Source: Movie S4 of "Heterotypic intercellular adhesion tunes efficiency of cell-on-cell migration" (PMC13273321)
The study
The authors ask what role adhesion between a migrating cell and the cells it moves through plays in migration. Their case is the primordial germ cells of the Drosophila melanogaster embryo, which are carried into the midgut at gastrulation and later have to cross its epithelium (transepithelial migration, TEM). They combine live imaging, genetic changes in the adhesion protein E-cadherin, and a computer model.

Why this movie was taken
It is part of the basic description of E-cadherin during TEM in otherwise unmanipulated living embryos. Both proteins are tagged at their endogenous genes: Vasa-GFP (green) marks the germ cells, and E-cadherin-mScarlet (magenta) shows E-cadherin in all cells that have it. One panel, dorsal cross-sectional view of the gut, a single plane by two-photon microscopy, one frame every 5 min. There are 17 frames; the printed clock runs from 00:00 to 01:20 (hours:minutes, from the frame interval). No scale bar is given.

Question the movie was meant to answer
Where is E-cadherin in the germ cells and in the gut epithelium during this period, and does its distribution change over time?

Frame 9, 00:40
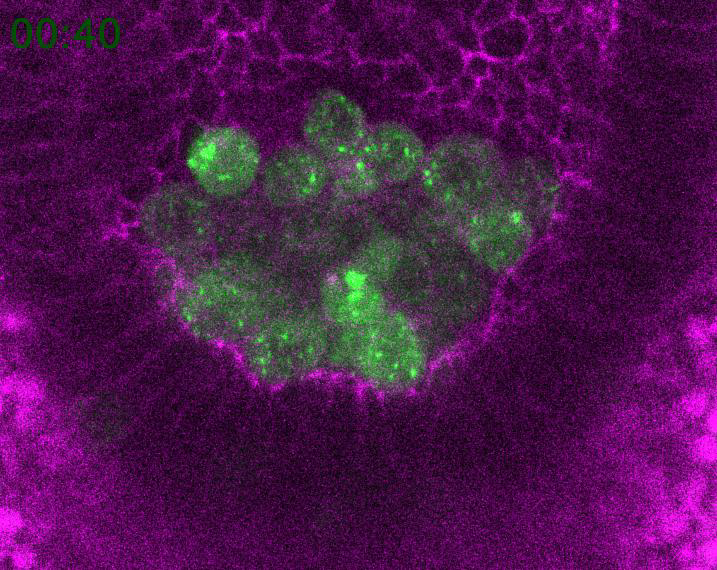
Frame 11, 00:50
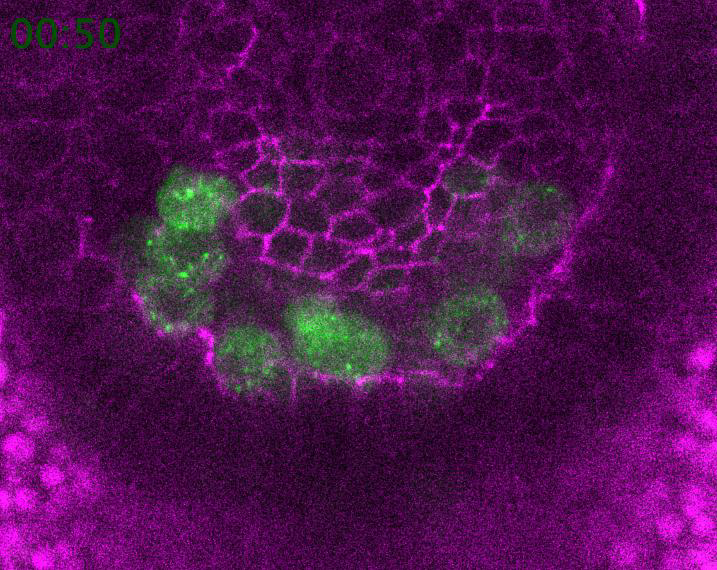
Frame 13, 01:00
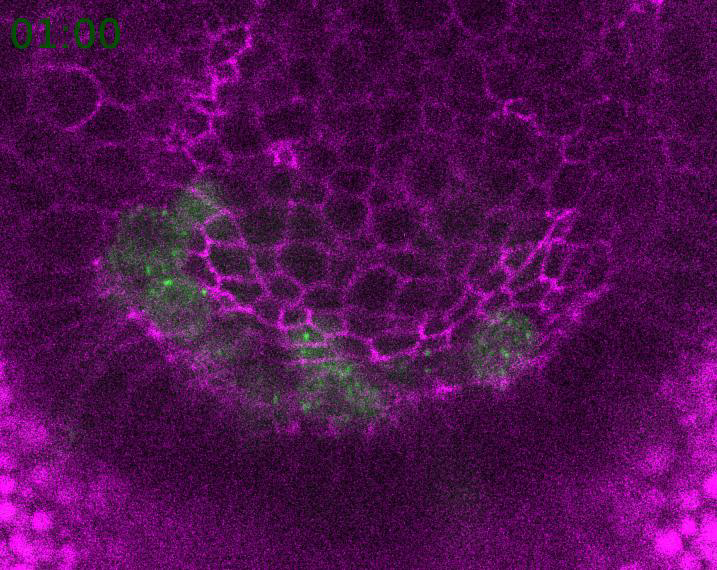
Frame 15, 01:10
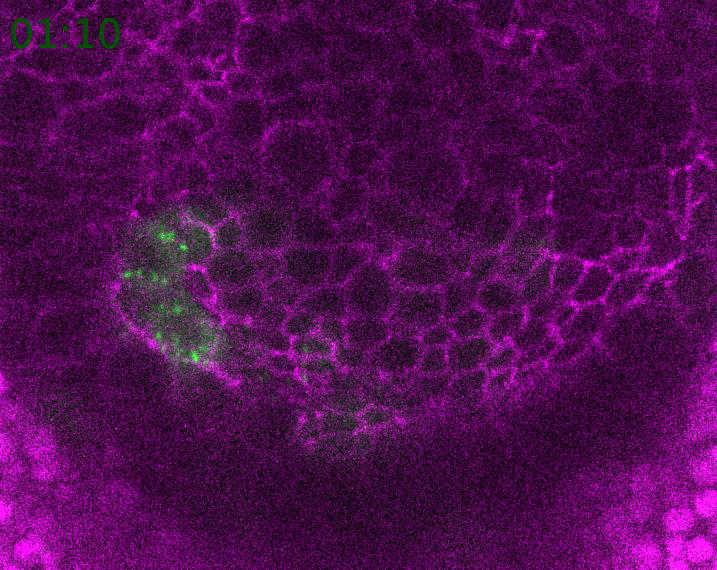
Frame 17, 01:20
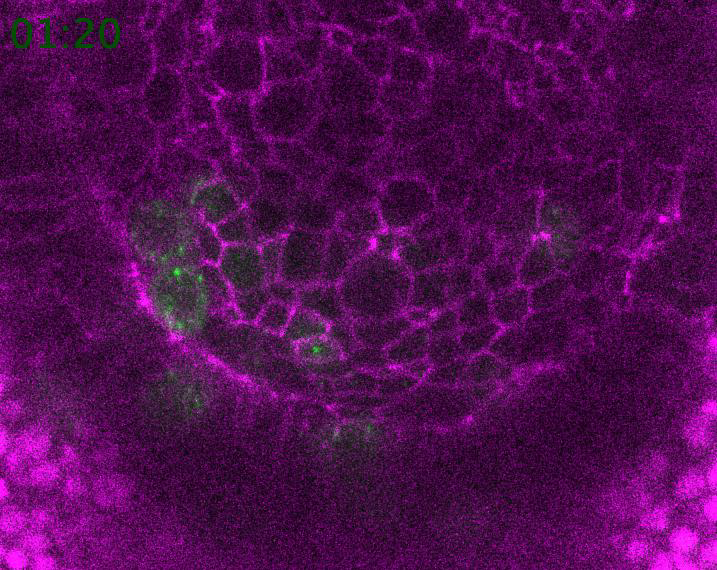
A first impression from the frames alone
Small Vasa-positive profiles sit inside distinct E-cadherin rings within the epithelial sheet and persist for about 20 min. Seen: a Vasa profile with puncta recurs at nearly the same place in the sheet from 01:00 to 01:20 and is outlined by E-cadherin at 01:10 and 01:20. It is narrower than the germ cells still in the pocket. Near the flank group another faint Vasa profile with a dark middle lies inside an E-cadherin outline from 01:05 to 01:20. Inference: these could be germ cells intercalated between midgut cells, with the narrow profile being a neck or leading part, so crossing may occur through the roof of the pocket as well as its outer wall. Such cells would have clear E-cadherin at their border while germ cells in the lumen do not. Caps of luminal germ cells projecting through the plane are the main alternative.

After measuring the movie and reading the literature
Blurred germ cell signal mistaken for ringed cells
A small germ cell marker signal does sit over the gut cell sheet for about 20 minutes, but it spreads across several gut cell outlines instead of filling one, so it is most likely the edge of a germ cell just outside the focal plane, although a germ cell tip pressing into the sheet is not excluded.

Germ cells must pass between midgut cells to leave the gut. The first reader saw small Vasa profiles inside E-cadherin rings in the face-on sheet and suggested germ cells intercalated in the roof of the pocket. The decisive test, a z-reslice, cannot be run on a single-plane movie, and everything here is one main site and one flank site in one embryo.

The Vasa spot is real. It is present in 5 of 5 frames from 01:00 to 01:20, moves with the sheet, and is 2.6-5 times the sheet nearby. It is narrower than in-focus germ cells, 37-45 px against roughly 55-70 px.

The ring is where the reading fails. Cytoplasm filling a ring should stop at its wall. In 0 of 4 frames does one outline hold more than half of the excess Vasa; at 01:20 two neighbours hold 40% and 31%, and the signal crosses their shared wall without a step. At 01:00 several E-cadherin lines cross it. I asked whether E-cadherin outlines predict Vasa better than displaced outlines. A fully confined simulation was found in 10 of 10 cases; the real signal passed in 1 of 5 main-site frames and 0 of 5 flank frames. On repeat it passed in 2 of 4, at 01:10 (p = 0.007) and 01:15 (p = 0.043). Mixtures show 01:05 and 01:20 like pure blur, 01:10 like a quarter-confined signal, and 01:15 unable to tell a quarter from none. Because the sheet is confluent, any spot over it appears to lie inside an outline.

A bright germ cell fills this place at 00:40-00:55, and the signal falls as the sheet comes over it, though some of that may be bleaching. The simplest account is a germ cell cap just outside the plane, which the first reader named as the main alternative. I put it at about 75%. That it is the same cell, and on which side of the sheet it lies, is inferred.

Against me: the 01:10 alignment, sharp puncta at 01:10 and 01:20, a few sharp edge sectors at 01:10 and 01:15, movement with the sheet, and walls at the 76th-98th percentile. So a tip pressing into the sheet keeps about 18%.

Fig. S1 shows only 00:00, 00:10 and 00:50 of this movie. Fig. 1E has Vasa patches over a face-on mesh in fixed tissue. The paper already reports crossing germ cells with E-cadherin at their border and dorsally biased exit, so even the favourable reading would add little. None of 4 other movies has this view.

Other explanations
1) Germ cell tip indenting or starting to enter between gut cells at the rim: about 18%. For: frame 15 and weakly 16, sharp puncta, movement with the sheet, bright walls. Against: main-site frames 14 and 17 show no confinement, and no frame has over half the signal in one polygon. Untested: needs a z-stack.
2) Germ cell neck filling one polygon, with the ring as its own border (the reader's reading): about 4%. Against: a mostly confined signal was found in every simulation and matches 0 of 4 real frames. Whose E-cadherin the ring is was not tested; germ-cell-only removal would be needed.
3) Bleed-through or background: about 2%. Against: the spot is 2.6-5 times the nearby sheet; a small rise on bright walls is not excluded.
4) Vasa fragment taken up by or shed near a gut cell: about 1%; not tested separately.

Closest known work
Nearest: PMC13273321 (source, opened). Same: germ cells cross the midgut epithelium singly, with E-cadherin at the germ cell-epithelium border, and exit biased dorsally. Differs: border seen in cross-section, not as rings in a face-on sheet.
PMC7479147 (opened, selected passages): two-photon imaging of germ cell dispersal; germ cells individually transmigrate through the endoderm, and E-cadherin stays on their surface. Differs: about cluster separation.
PMC2911388 (opened, only reference-list hits): not a test. Kunwar 2008 and Seifert and Lehmann 2012 seen only as citations.
Left as new: nothing established. A face-on view of a tip entering at the rim would be new only if z-stacks showed it.

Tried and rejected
Thresholded diameters: clusters merged, so sizes came mainly from radial profiles. First shift test returned no output and was rewritten. In-focus germ cells as positive controls: labels came from Vasa itself and three of four masks merged with neighbours, so only a sanity check; the power argument rests on synthetic signals. The pure-blur synthetic itself gave p = 0.017, 0.66, 0.067, 0.09 in frames 14-17, so p values near 0.02 are not strong evidence of confinement. Wall brightness was not compared with rim cells alone, so it is left undecided.

